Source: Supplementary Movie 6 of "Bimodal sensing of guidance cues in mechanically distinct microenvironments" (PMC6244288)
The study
The authors print thin lines of type-I collagen on polyacrylamide gels of defined stiffness, as single-direction lines or crossed grids, and test how carcinoma cells sense and follow them when contractility, actin assembly or microtubules are perturbed.

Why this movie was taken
It is part of the tests of myosin II contractility. Live MDA-MB-468 human breast carcinoma cells are on a stiff gel (G' = 50 kPa) carrying an orthogonal collagen grid, in 50 µM blebbistatin, which inhibits myosin II. One panel: the cells appear in greyscale transmitted light, with no label on them evident; the red lines are the printed collagen grid (lines 1 µm wide, 15 µm apart, usable as a scale). The material between the lines is gel without printed collagen. The printed clock (hours:minutes) runs from 00:00 to 00:54 over 55 frames, so about 1 min per frame. Whether 00:00 marks drug addition or plating is not stated.

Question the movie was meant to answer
With myosin II inhibited, what shape do cells take on a stiff collagen grid, and how, if at all, do they extend and move relative to its lines?

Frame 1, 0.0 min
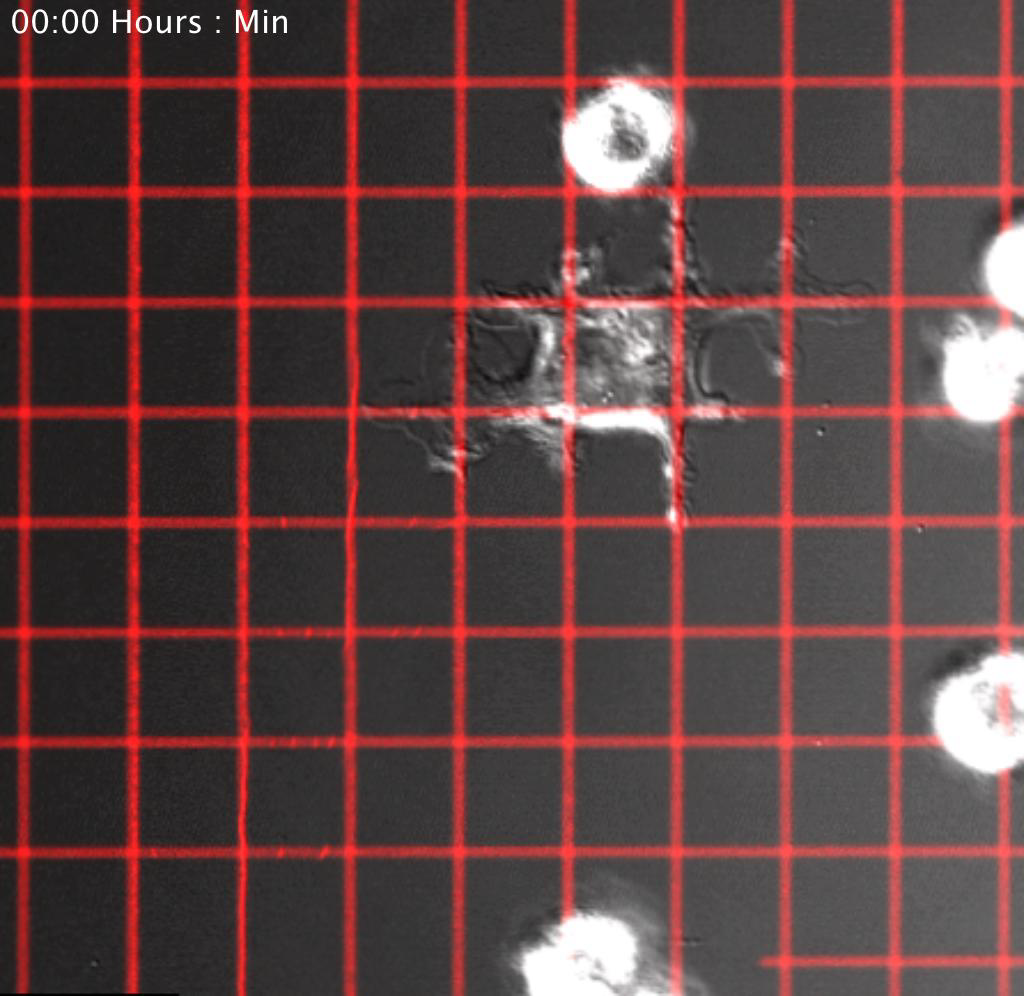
A breast carcinoma cell grips printed collagen through integrins, which link the collagen to its actin cytoskeleton. Arp2/3- and formin-driven actin assembly pushes the membrane outward, while myosin II normally pulls on the same network, tensing the cortex, loading adhesions so the cell can sense stiffness, and retracting protrusions that lose out. A grid offers a choice at each crossing, so a contractile cell must settle competing pulls along two axes. Blebbistatin holds myosin II in a weakly actin-bound state, so the test is whether protrusion and adhesion alone can shape and steer the cell.

Here one cell has spread and adopted the grid's geometry. Its thick body fills roughly one 15 µm square, and arms run outward along lines in both directions, spanning about 70 µm along the horizontal axis. Some arms have side branches at crossings, so several directions are held at once. Thin, ruffled lamellae also extend over gel without printed collagen, and concave edges bridge between arms, suggesting that some edge tension remains or that membrane is simply pinned at the adhesive lines. The other cells are rounded and barely spread; whether they are newly attached, dividing or unhealthy cannot be told. Movement cannot be judged yet.

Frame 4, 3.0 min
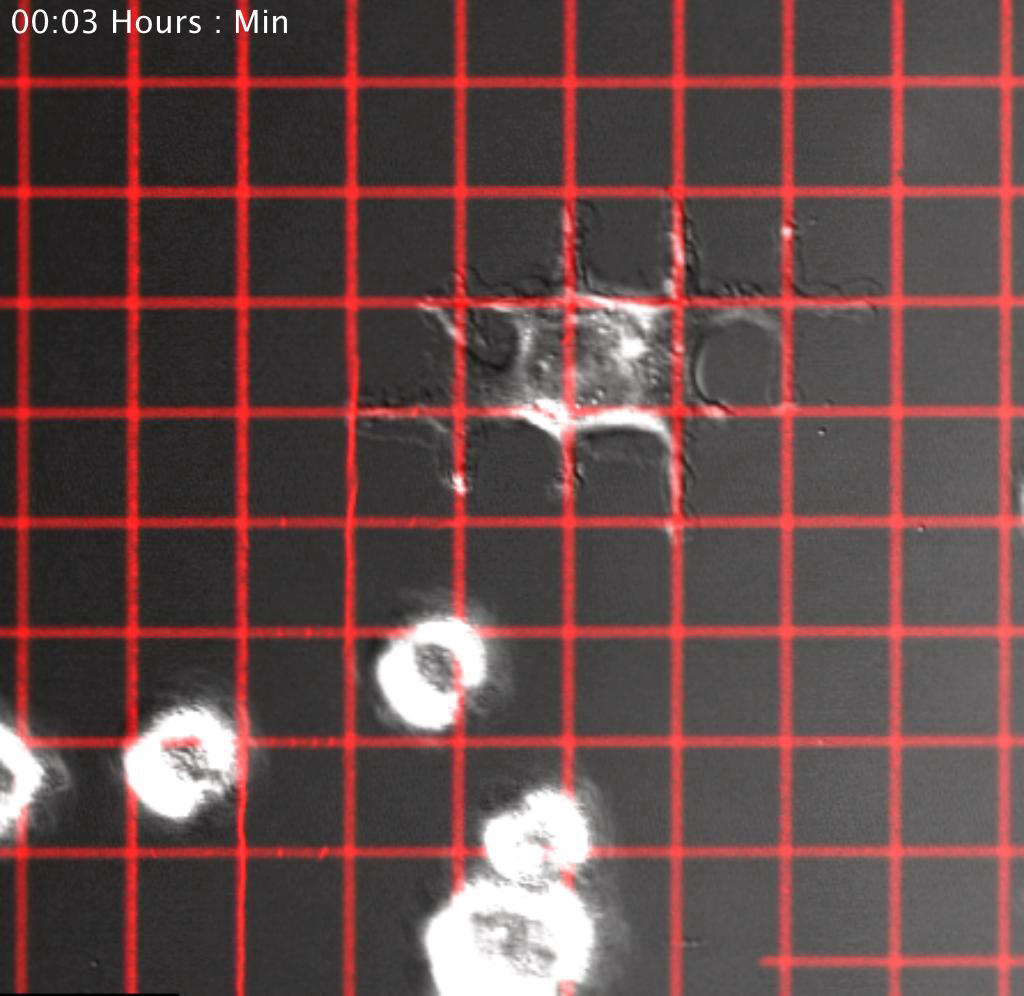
With myosin II inhibited, the spread cell keeps extending along several collagen lines at once, while its body stays in the same grid square. One upper arm, which began as a broad ruffle beside its line, narrows onto the collagen and lengthens by about 6 µm in 3 min. The leftward arm on the upper horizontal line gains about 9 µm, and on the opposite side a thin process runs down a vertical line to the next crossing, framing a square of bare gel. Speeds of 2–3 µm/min fit actin polymerisation pushing the membrane. Over bare gel, the thin lamellae at the left side shrink, probably because extensions that find no collagen cannot form lasting adhesions and fold back under membrane tension. Growth on opposing sides nearly balances: the granular cytoplasm creeps only about 1.5–2 µm leftward.

The rounded cells need correcting: several cross tens of micrometres per minute, far too fast for crawling, so they are probably unattached and drifting in the medium.

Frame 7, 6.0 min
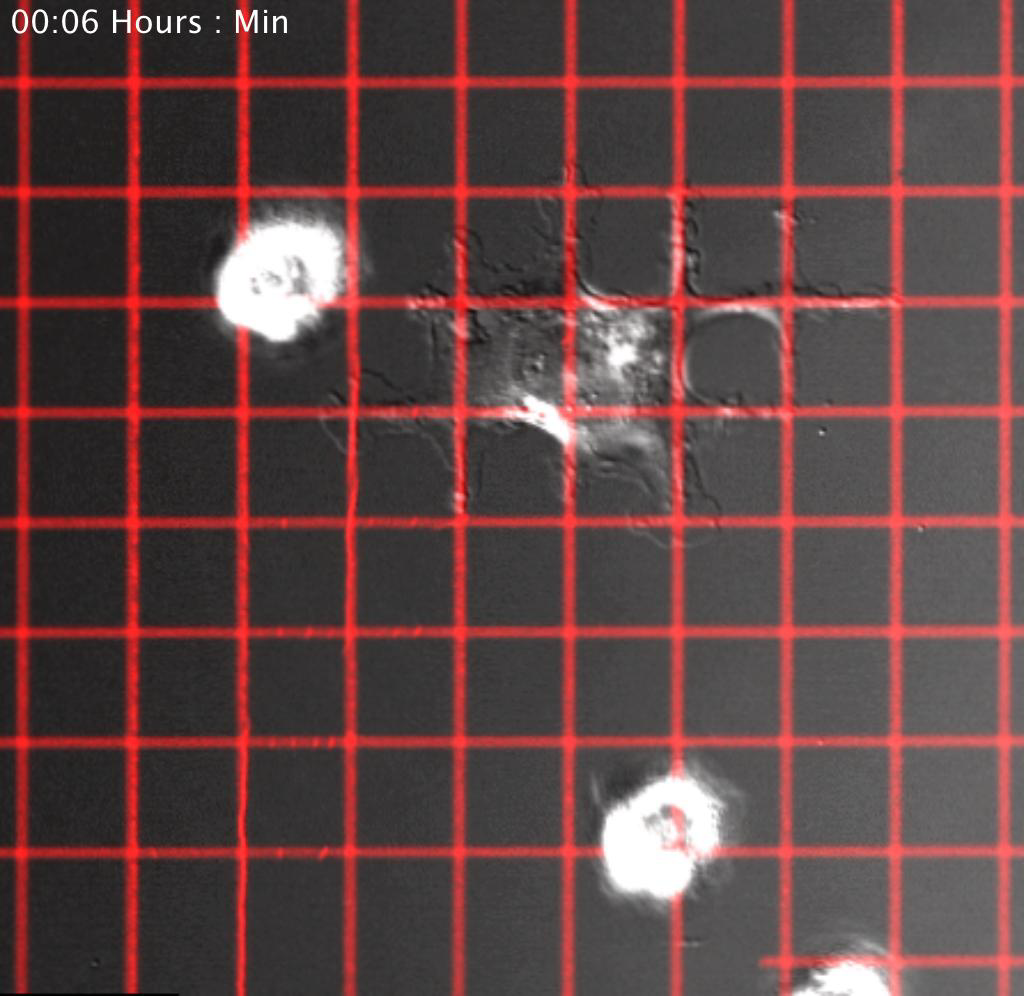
The cell is now filling in its webbing as well as lengthening its arms, so actin-driven spreading is outpacing whatever tension kept its edges concave. Cytoplasm closes the left-hand gap between two horizontal lines, and the thick, curved lower edge gives way to a thin sheet that advances several micrometres between two arms, mostly after 4 min. My earlier idea that bare gel makes lamellae fold back was too simple: sheets can cross it when flanking arms anchor them on collagen. Weak contraction of edge actin bundles under blebbistatin would probably favour this.

Tips also advance: two upper arms gain 5–6 µm, and the lower-right arm spreads into a fan about 12 µm wide around a crossing, as if sampling all its branches. On the right, the lower arm meets the descending process, apparently closing a ring around a square of bare gel. That hole stays open and rounded, so some edge tension probably persists. No major arm retracts and the body stays put: this is spreading without migration.

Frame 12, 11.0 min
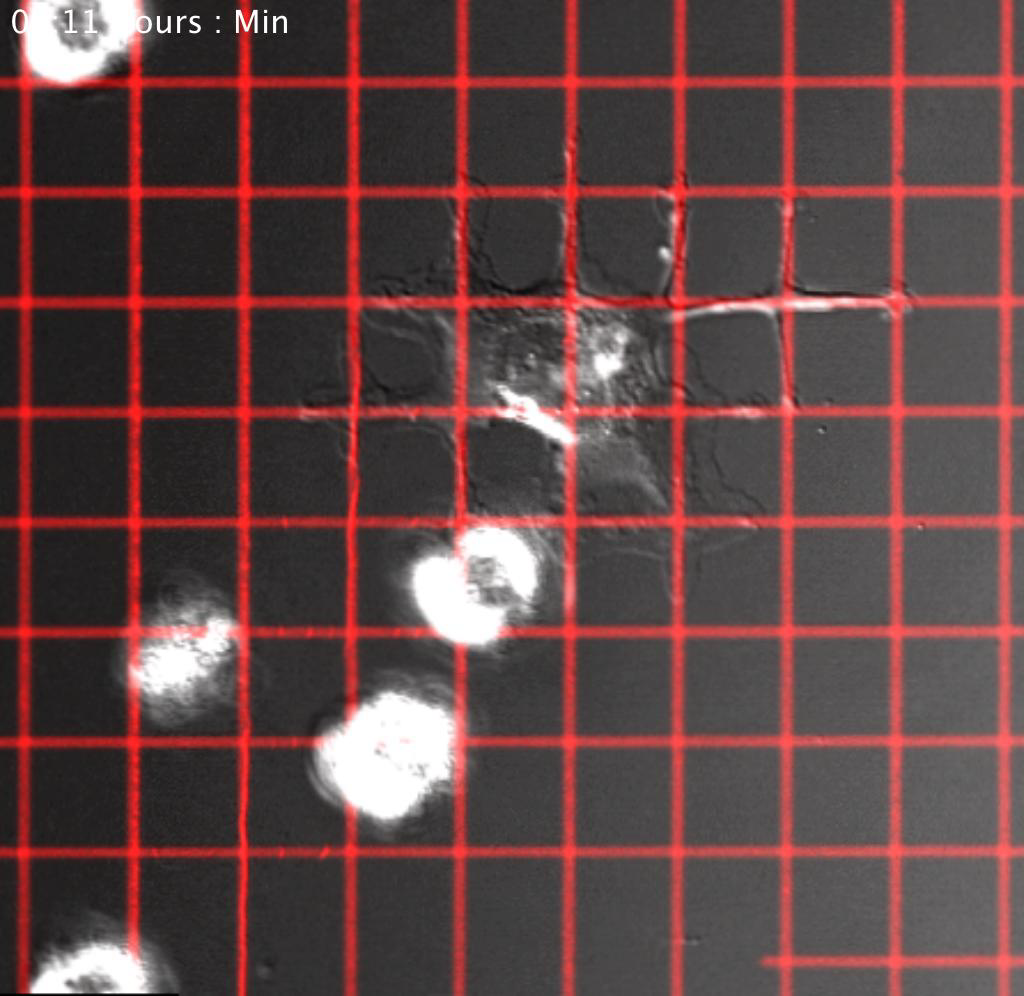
The cell is now redistributing its material: arms to the upper right thin while the left and lower sides spread. Around the right-hand hole, the rounded corner webs drain away, mostly after 8 min, leaving taut, narrow processes. The long horizontal arm cuts slightly off its collagen line near the body, and the neighbouring upper arm becomes a thin strand with a bead of cytoplasm. Such straightening means tension, probably from membrane and residual actin contraction. Both tips stay anchored, consistent with adhesions that weak myosin II pulling does not release.

Elsewhere, actin-driven growth continues: the upper-left vertical arm gains about 8 µm and the horizontal arm beside it 5–6 µm. A process along the next vertical line appears to join the two left arms, framing another bare square. The lower-right fan extends along its crossing lines, and thin sheet spreads between them. Losses and gains are local; the thick body has barely moved, so this is remodelling, not yet migration.

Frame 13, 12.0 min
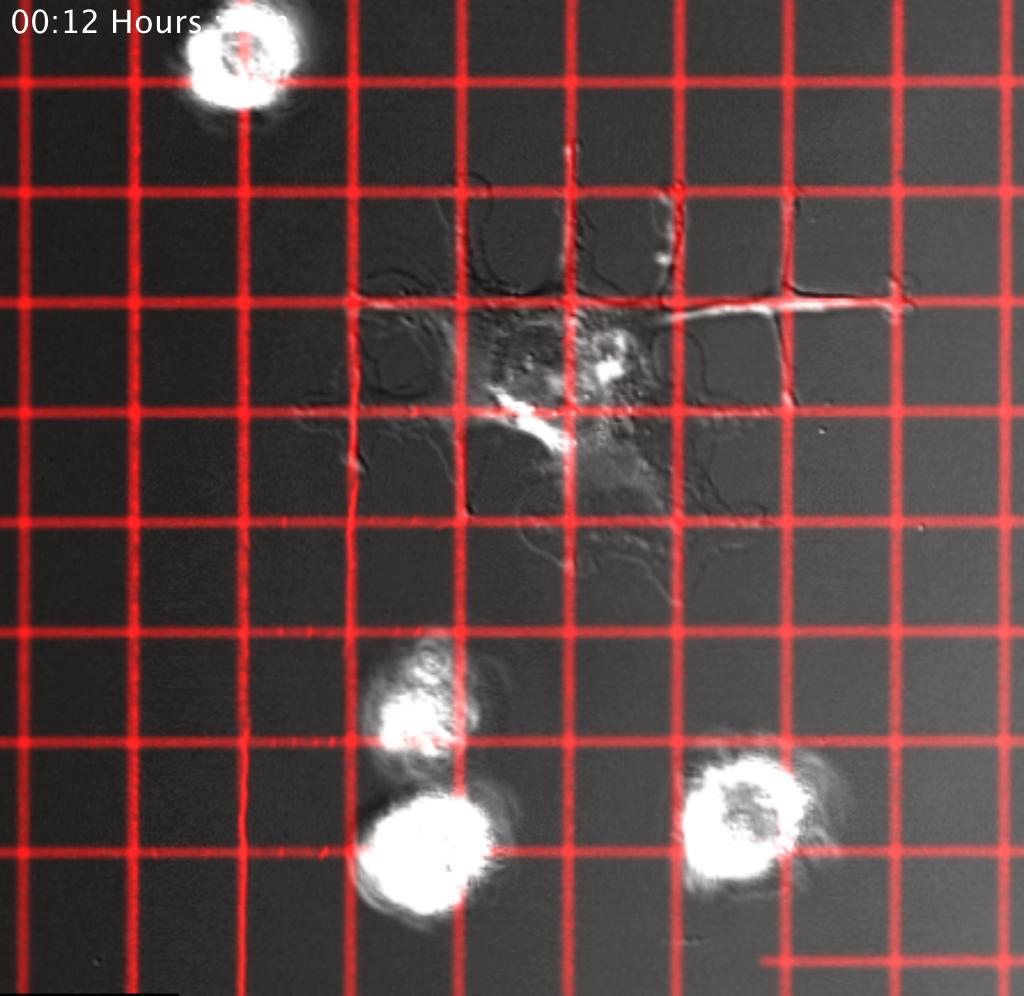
The cell continues its slow, actin-driven spreading, and a minute adds only small steps. On its left side, the upper horizontal arm gains about 2 µm and reaches the next vertical line, while a process beneath the lower arm now shows a distinct tip a few micrometres down that same line. Cytoplasm also spreads inward around the enclosed square, narrowing the bare-gel hole. This again suggests that sheet can cross bare gel when collagen-bound arms flank it.

The rounded cell that overlapped the lower margin has gone, revealing a thin, rounded lobe across a collagen line. Because that area was hidden, the lobe cannot be dated to this minute. The nearby edge shows no obvious recoil, so the departing cell was probably floating above rather than attached to it.

The long right arm remains taut, and the beaded upper strand persists. The body stays put.

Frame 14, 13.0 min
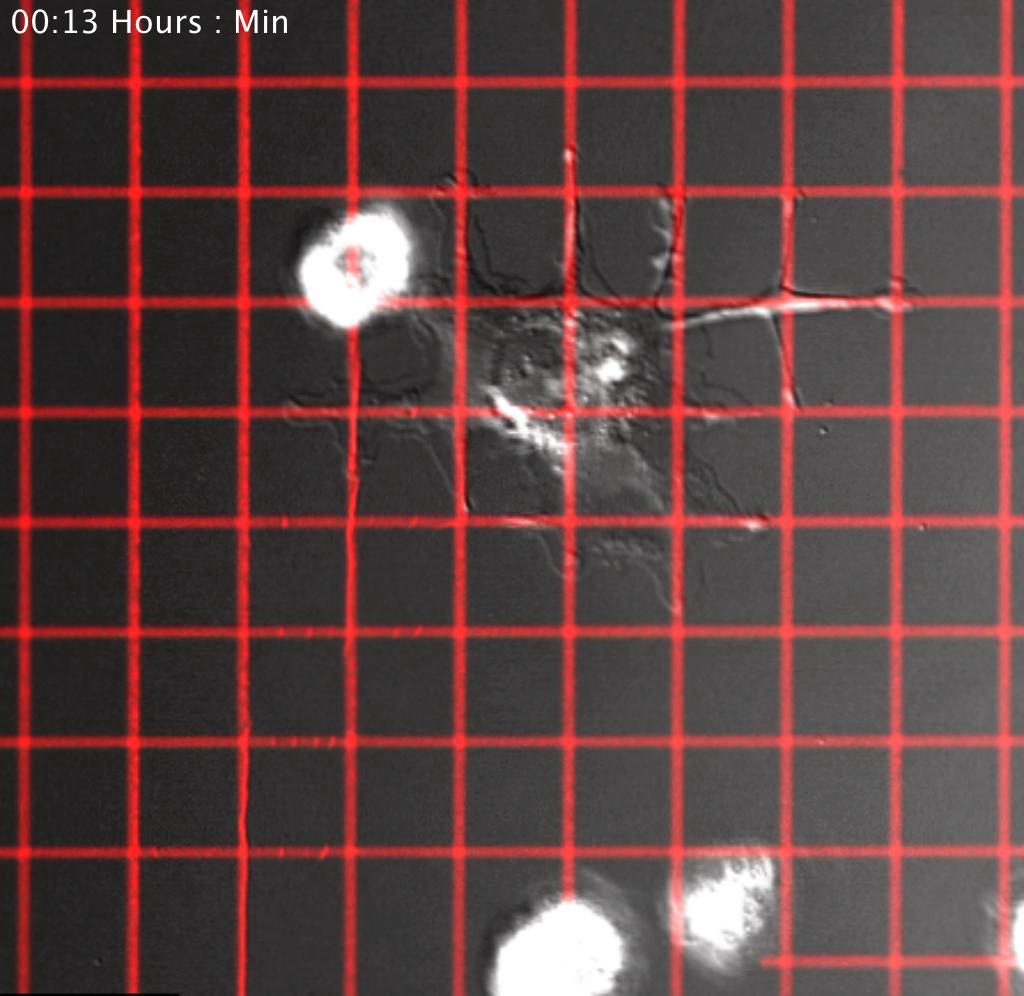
The cell is now concentrating some exploratory sheets onto collagen, while its overall shape hardly changes. At the lower margin, the rounded lobe that straddled a horizontal line loses its bulging outline and becomes a thicker tip lying along that line, about 2 µm farther out. The lower-right fan makes a similar change: its thin, diffuse end condenses into a compact tip, without an obvious gain in length. This resembles the earlier narrowing of a ruffle into an arm. Probably adhesion on collagen holds cytoplasm there while unsupported membrane folds or is drawn in. Membrane tension could do this with little myosin II pulling, though incomplete inhibition is also possible.

Between these tips, the sheet stays spread over bare gel, with the process at its lower corner gaining at most 1 µm, so condensation is local rather than a whole-cell contraction. The taut right arm and thick body stay put. A drifting rounded cell now hides the upper-left arm's end, so its progress cannot be judged.

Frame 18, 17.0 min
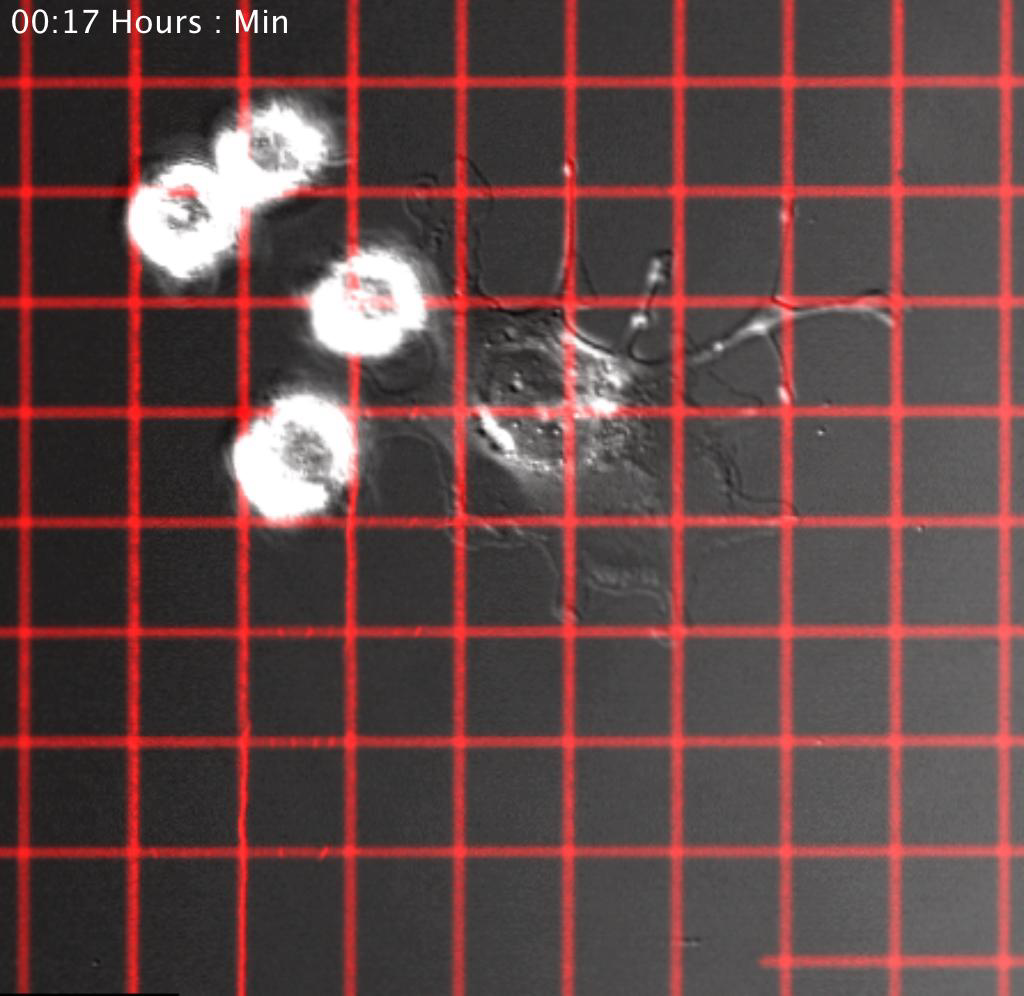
The cell is becoming asymmetric, giving up ground on its upper-right side while spreading downward. The upper arm at the right of the body releases from its crossing after 14 min and shortens by about 8 µm, leaving a beaded strand tilted off the collagen. Between this arm and its left neighbour, the margin draws back several micrometres into a thickened concave edge. The long right arm, still held near its tip, bends as its root is pulled down, and the granular cytoplasm shifts the same way by perhaps 3–4 µm.

Meanwhile the two lower tips gain about 6 and 4 µm along vertical lines, the lower-right tip gains about 4 µm, and sheet spreads around the lower-left crossing. My suggestion that weak myosin leaves arms anchored was too strong: adhesions can release. Membrane tension, actin turnover or residual contractility could drive withdrawal. Whether this becomes migration is open.

One rounded cell has lingered over the upper-left arm since 14 min, so it may be loosely attached; newcomers hide the left tips.

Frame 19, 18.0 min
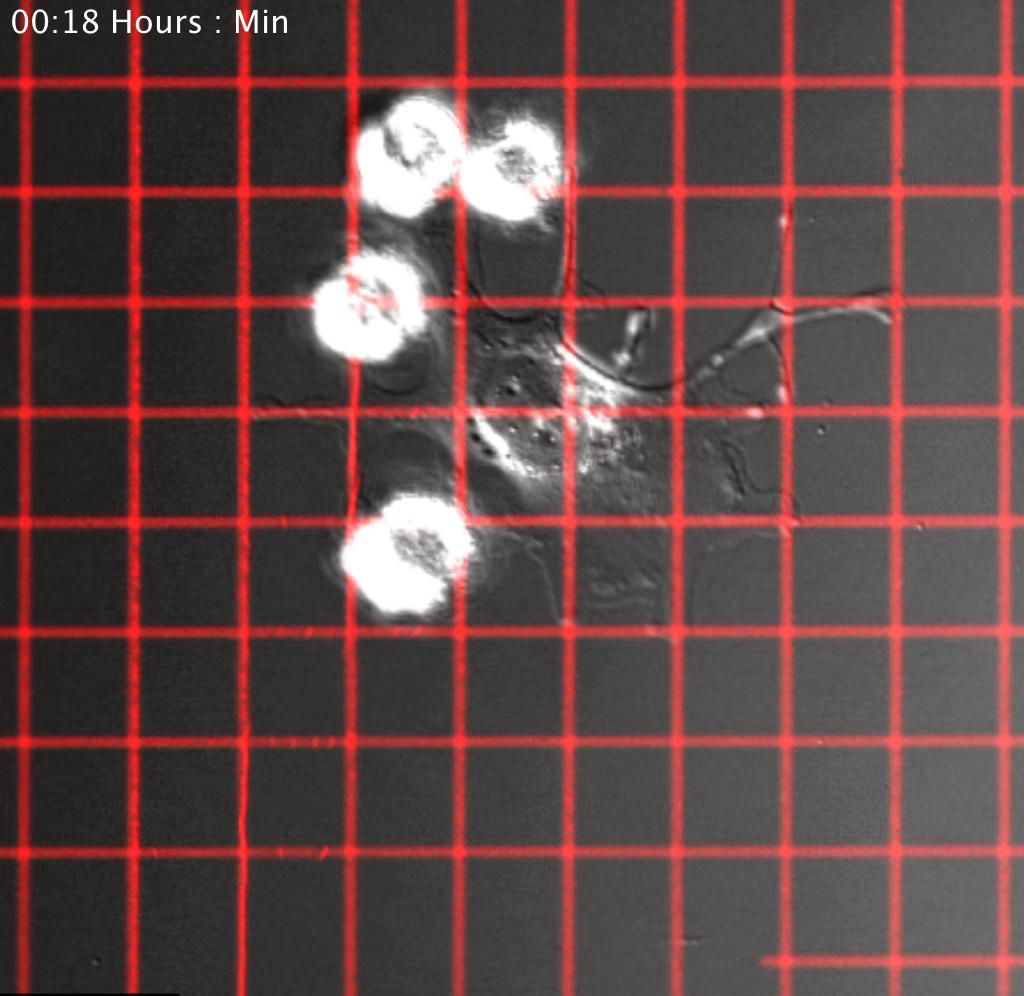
The cell is rapidly taking back its released upper-right arm, with the margin around it moving inward too. The beaded strand's free tip drops about 8 µm in a minute, leaving a short stub over bare gel, while the thick concave edge beside it retreats 3–4 µm and forms one smooth arc with the long right arm. Withdrawal after release suggests stored tension, probably in membrane and edge actin; residual myosin II activity cannot be excluded. The right arm stays held near its far end, so adhesion is being lost arm by arm.

On the left, a departing rounded cell uncovers the lower horizontal arm again, now a thin process reaching about the next crossing, almost a full grid spacing beyond the enclosed square. Its tip was about 8 µm beyond that square at 13 min and 11 µm at 15 min, so it has kept growing at roughly 1 µm/min, away from the retraction. The lower tips barely advance, so this minute's retraction is not matched by visible growth below. The nuclear region and granules settle about 1 µm farther downward, in step with the last few minutes: polarisation is building, but not yet clear migration.

